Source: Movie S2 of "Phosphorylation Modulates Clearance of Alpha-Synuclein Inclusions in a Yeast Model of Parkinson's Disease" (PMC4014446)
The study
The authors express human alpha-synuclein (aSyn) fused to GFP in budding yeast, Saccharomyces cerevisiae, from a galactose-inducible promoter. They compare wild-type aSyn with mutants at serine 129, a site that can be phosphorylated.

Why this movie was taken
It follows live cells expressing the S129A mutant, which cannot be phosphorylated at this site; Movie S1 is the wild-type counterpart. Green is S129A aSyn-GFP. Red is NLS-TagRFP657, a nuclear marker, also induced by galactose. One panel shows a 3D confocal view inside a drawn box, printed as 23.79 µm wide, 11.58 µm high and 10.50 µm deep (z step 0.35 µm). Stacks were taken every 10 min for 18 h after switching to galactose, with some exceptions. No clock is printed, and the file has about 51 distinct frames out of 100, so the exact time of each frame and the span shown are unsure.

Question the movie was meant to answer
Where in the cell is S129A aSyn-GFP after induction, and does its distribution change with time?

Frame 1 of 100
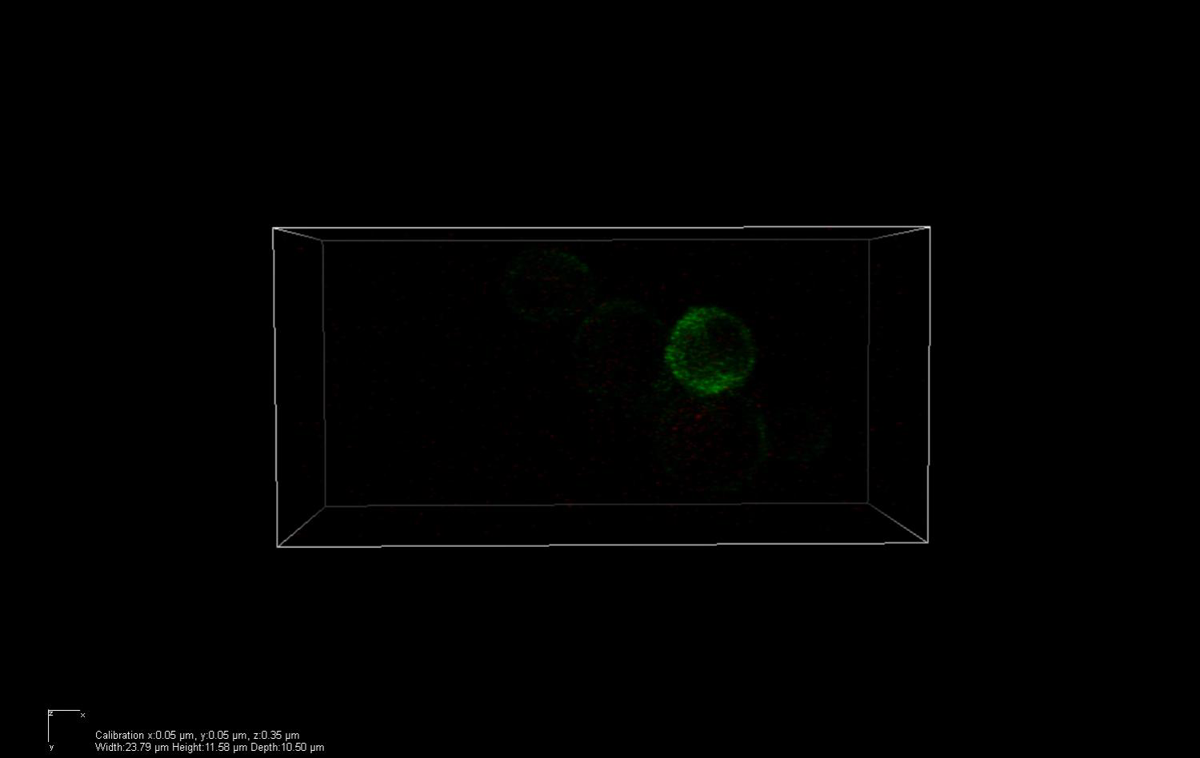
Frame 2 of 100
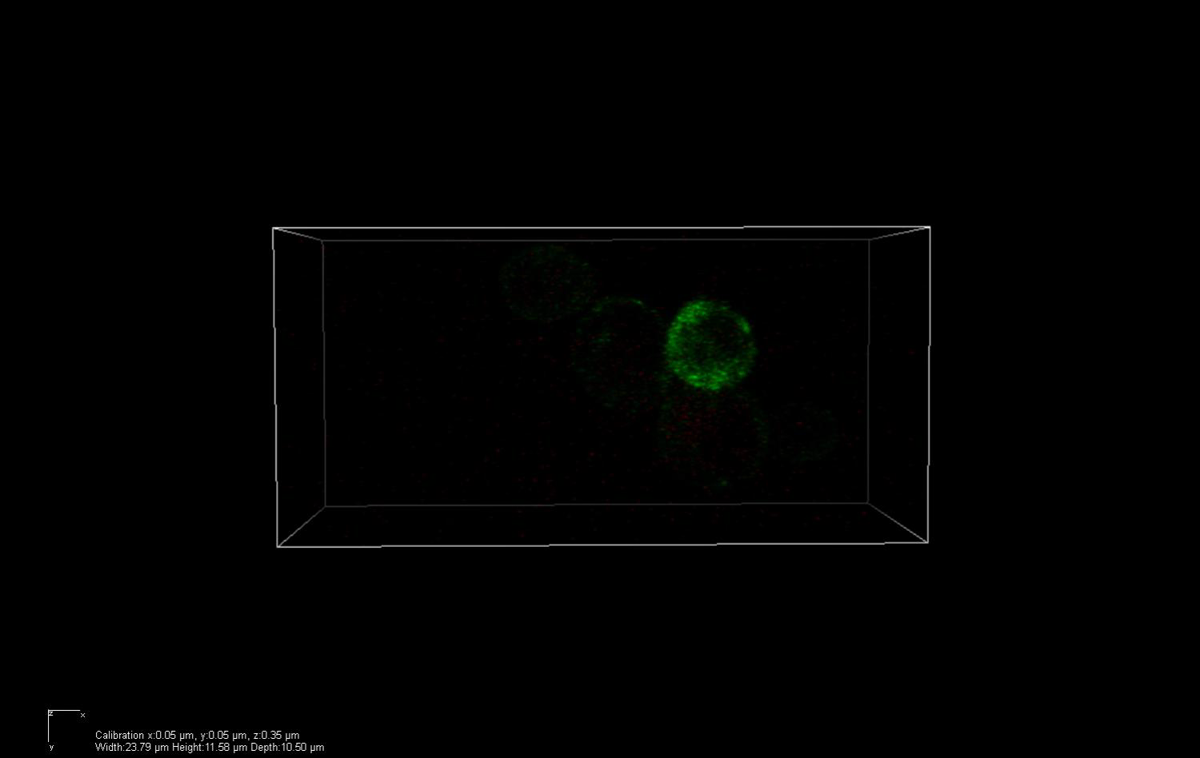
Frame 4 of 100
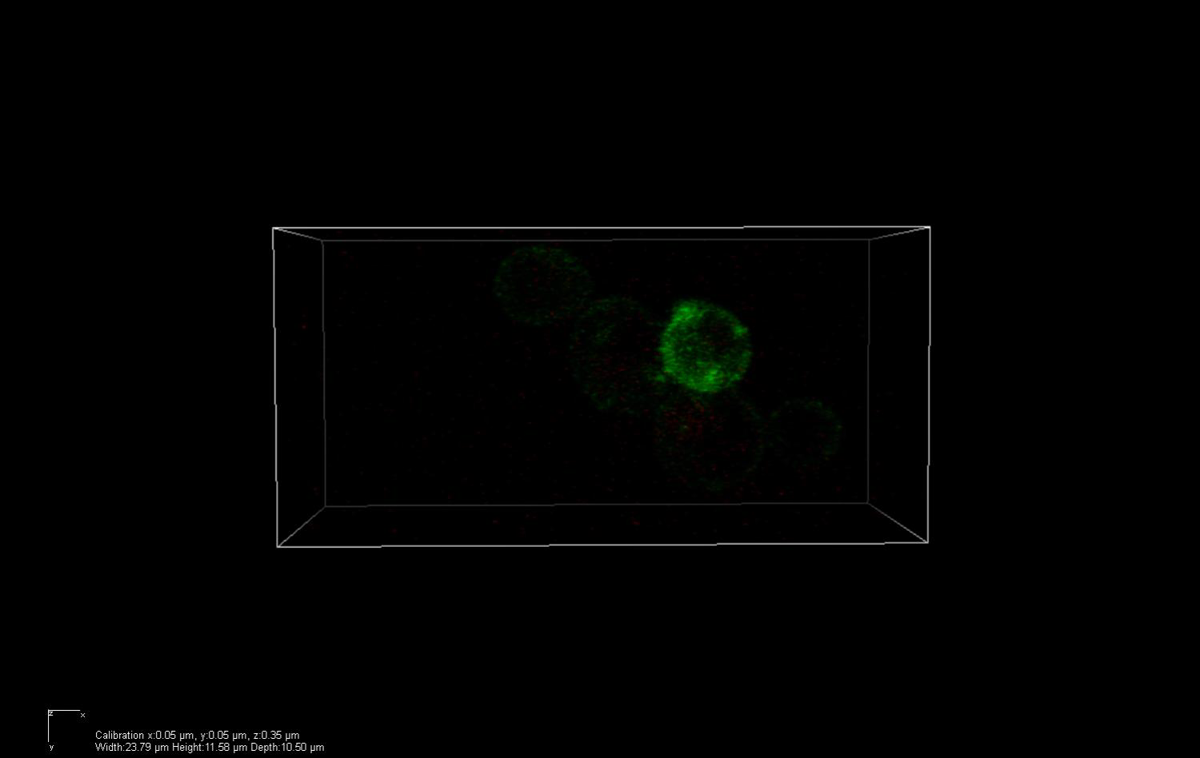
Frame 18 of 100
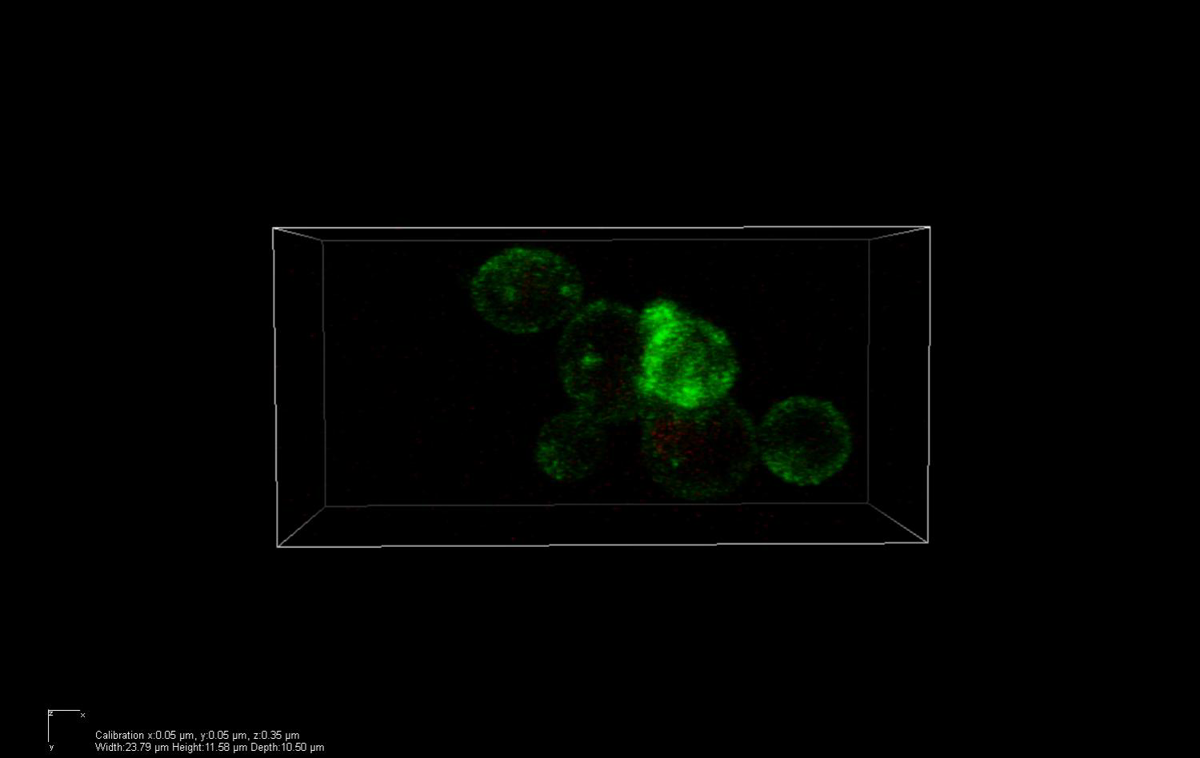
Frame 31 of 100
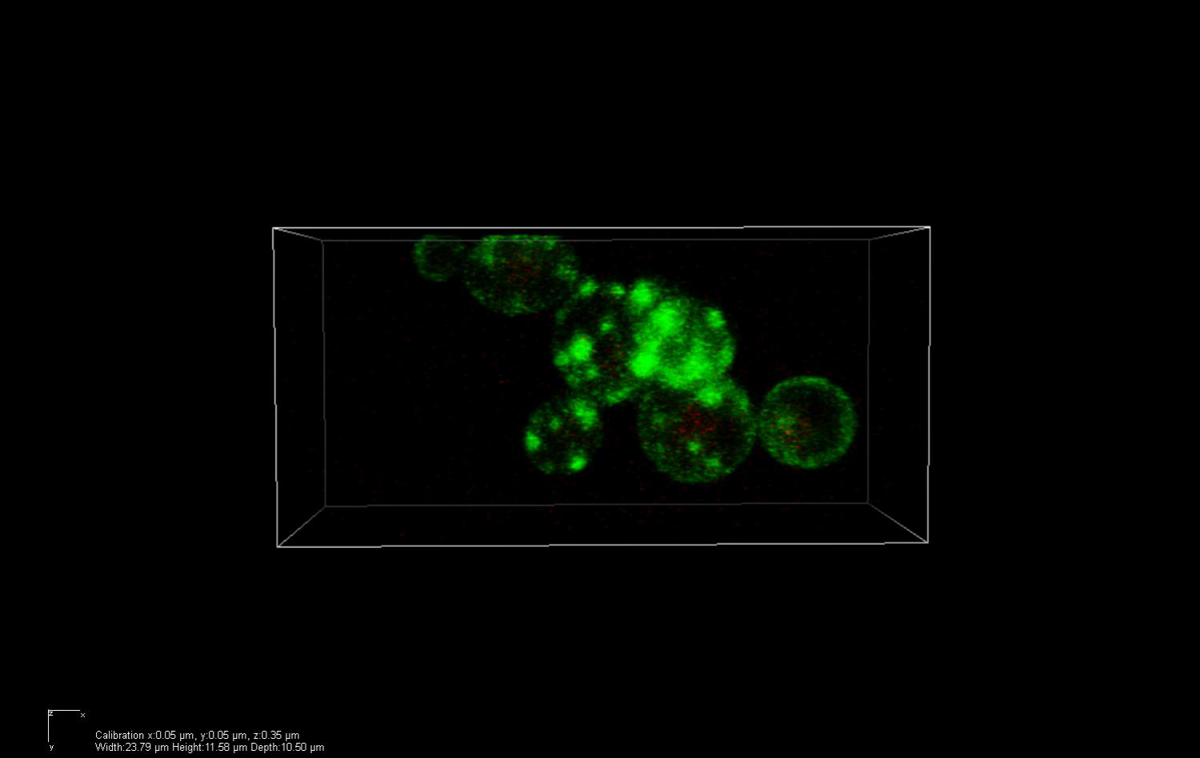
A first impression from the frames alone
Focus onset does not follow aSyn brightness: the brightest cell and the strong-rimmed daughter condense later than a dim cell. Seen: the bright cell has by far the most S129A aSyn-GFP from frame 1, yet its signal stays diffuse or in broad patches until about frames 29-40. The much dimmer cell beside it has a lasting compact focus by about frames 12-17. The far-end cell has one of the strongest rims among the dim cells at frames 18-31 but forms clear foci only after frame 50. Inference: a single concentration threshold, as invoked in the notes, cannot by itself order these cells. A second factor may gate condensation, such as vesicle supply, lipid composition, cell-cycle stage, cell age or clearance. Alternatives: broad patches in the bright cell may hide small foci, or this cell may be unhealthy or autofluorescent.

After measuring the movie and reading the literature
Alpha-synuclein clumping loosely follows brightness in six cells
In two yeast movies, two of four testable daughter cells stayed free of inner alpha-synuclein clumps at a brightness where their mothers already had them, but correcting for cell size shrinks the gap in the mutant movie, and the very bright cell may simply hide its first clumps.

The question is whether the amount of alpha-synuclein in a cell decides when it first gathers into foci. The needed tests are: could a focus be seen in each cell, does the order survive correction for cell size, do other daughters agree, and does true concentration agree. The last cannot be run, because only rendered projections exist. The size test went mostly against the claim.

The dim cell's early focus is real, from frame 6 and strong by frame 16, in a cell about 16 times dimmer at frame 1 than its bright neighbour.

The bright cell is weak evidence. The dim cell's own focus, pasted into it at frames 6-14, stood out in only 10-14% of trials. The bright cell also has a rim spot from frame 2 that stays in place and later becomes an obvious focus. One point remains for the reader: at frames 1-4 a focus as strong as the dim cell's frame 16 focus would have been found (97-100%) and was not there.

The far daughter is seen to be late by plain brightness. Up to frame 46 its deep interior has no strong focus at mean 61, while its presumed mother and another daughter had foci at about 32-34. Corrected for cell size, it is 2-fold above its mother, only 1.3-fold above one daughter, and not clearly above two other cells. It also gathers a broad patch beside its bud.

In the wild-type movie one daughter lacks deep-interior foci at mean 75, where its mother had one at mean 26. A thinner rim mask removes most of that sensitivity, and bright spots on its rim appear from about frame 31-34. Altogether 2 of 4 informative daughters exceed their mothers; the other two do not clearly do so, and a fifth was too dim to test.

So in these movies brightness orders onset loosely. Masking, cell size and ordinary spread explain most of it; a second factor in some daughters is possible. Its nature is untested: there is no membrane, endosome or cell-cycle marker. The source shows only that foci are vesicles or clusters.

The source plots percentages of cells with inclusions, not onset by level. The nearest paper opened, PMC6484782, reports a concentration threshold with CV 0.18-0.28 and 83-86% accuracy, so imperfect ordering is already known. What is left is two late daughters. Raw stacks with volume correction and an endosome marker, in many cells, would decide.

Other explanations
1. A second factor delays foci in some growing daughters, for example more fresh plasma membrane or fewer endosomes: about 25%. For: 2 of 4 informative daughters exceed their mothers (E over C 2-fold and WT daughter over mother about 3.5-fold, size-corrected); both have strong rims. Against: D and G are not clearly late; E is not above F or G after size correction; the WT daughter's result holds only for the deep interior and at 49% sensitivity at frame 25. Mechanism untested.
2. Common timing or a z shift: B's further foci, C, D and sharpening of A fall within frames 24-32 across very different brightness. About 10%. A global gain jump is unlikely because E and F do not step up with C and D; a z shift is not excluded.
3. B's early spot is one endocytic vesicle, not an inclusion (about 40%, compatible with the others): the paper places early foci in endocytic vesicles. Then B's very low onset level should not be counted.
4. Sick or autofluorescent bright cell: under 5%. Green rim, steady growth of signal, apparent budding, red steady at 4.6-4.8.

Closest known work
Nearest: PMC6484782 (opened by passages), single-cell aSyn-GFP in yeast under microfluidic control. Same: galactose-driven aSyn-GFP and each cell's level at its first inclusion. It reports concentration-dependent, not time-dependent onset, classifier accuracy 83-86%, onset CV 0.18 (WT) and 0.28 (A53T), inclusions in 83-86% of cells that reach threshold. Differs: no S129A; passages read do not compare daughters with mothers. What is left as new is only 2 daughters in which onset came later than in their mothers by projected level.
PMC4014446 (source, opened): S129A forms inclusions sooner; foci are vesicles or vesicle clusters.
PMC8468666 (opened): S129A is more stable and more gene copies give more inclusion cells; no single-cell onset order in the passages read.
PMC11795301 (abstract only): fission yeast endocytosis mutants do not form aSyn aggregates at comparable expression, so a second factor is already known in principle.
PMC12514572 (abstract only): aSyn reaches the yeast plasma membrane via the secretory machinery.

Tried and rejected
First crops missed part of the cluster (redone). Whole-cell contrast maxima rejected as an onset score because rims and bright texture inflate them; replaced with pasted real foci and interior masks. Bright cell as evidence against a threshold: rejected for frames 6-14. A rule that daughters are late: rejected, D and G are not clearly so. My earlier reading that E exceeds all its neighbours 2-3 fold: withdrawn after size correction. Global gain change at frames 24-26: not supported. Saturation before frame 34: rejected.

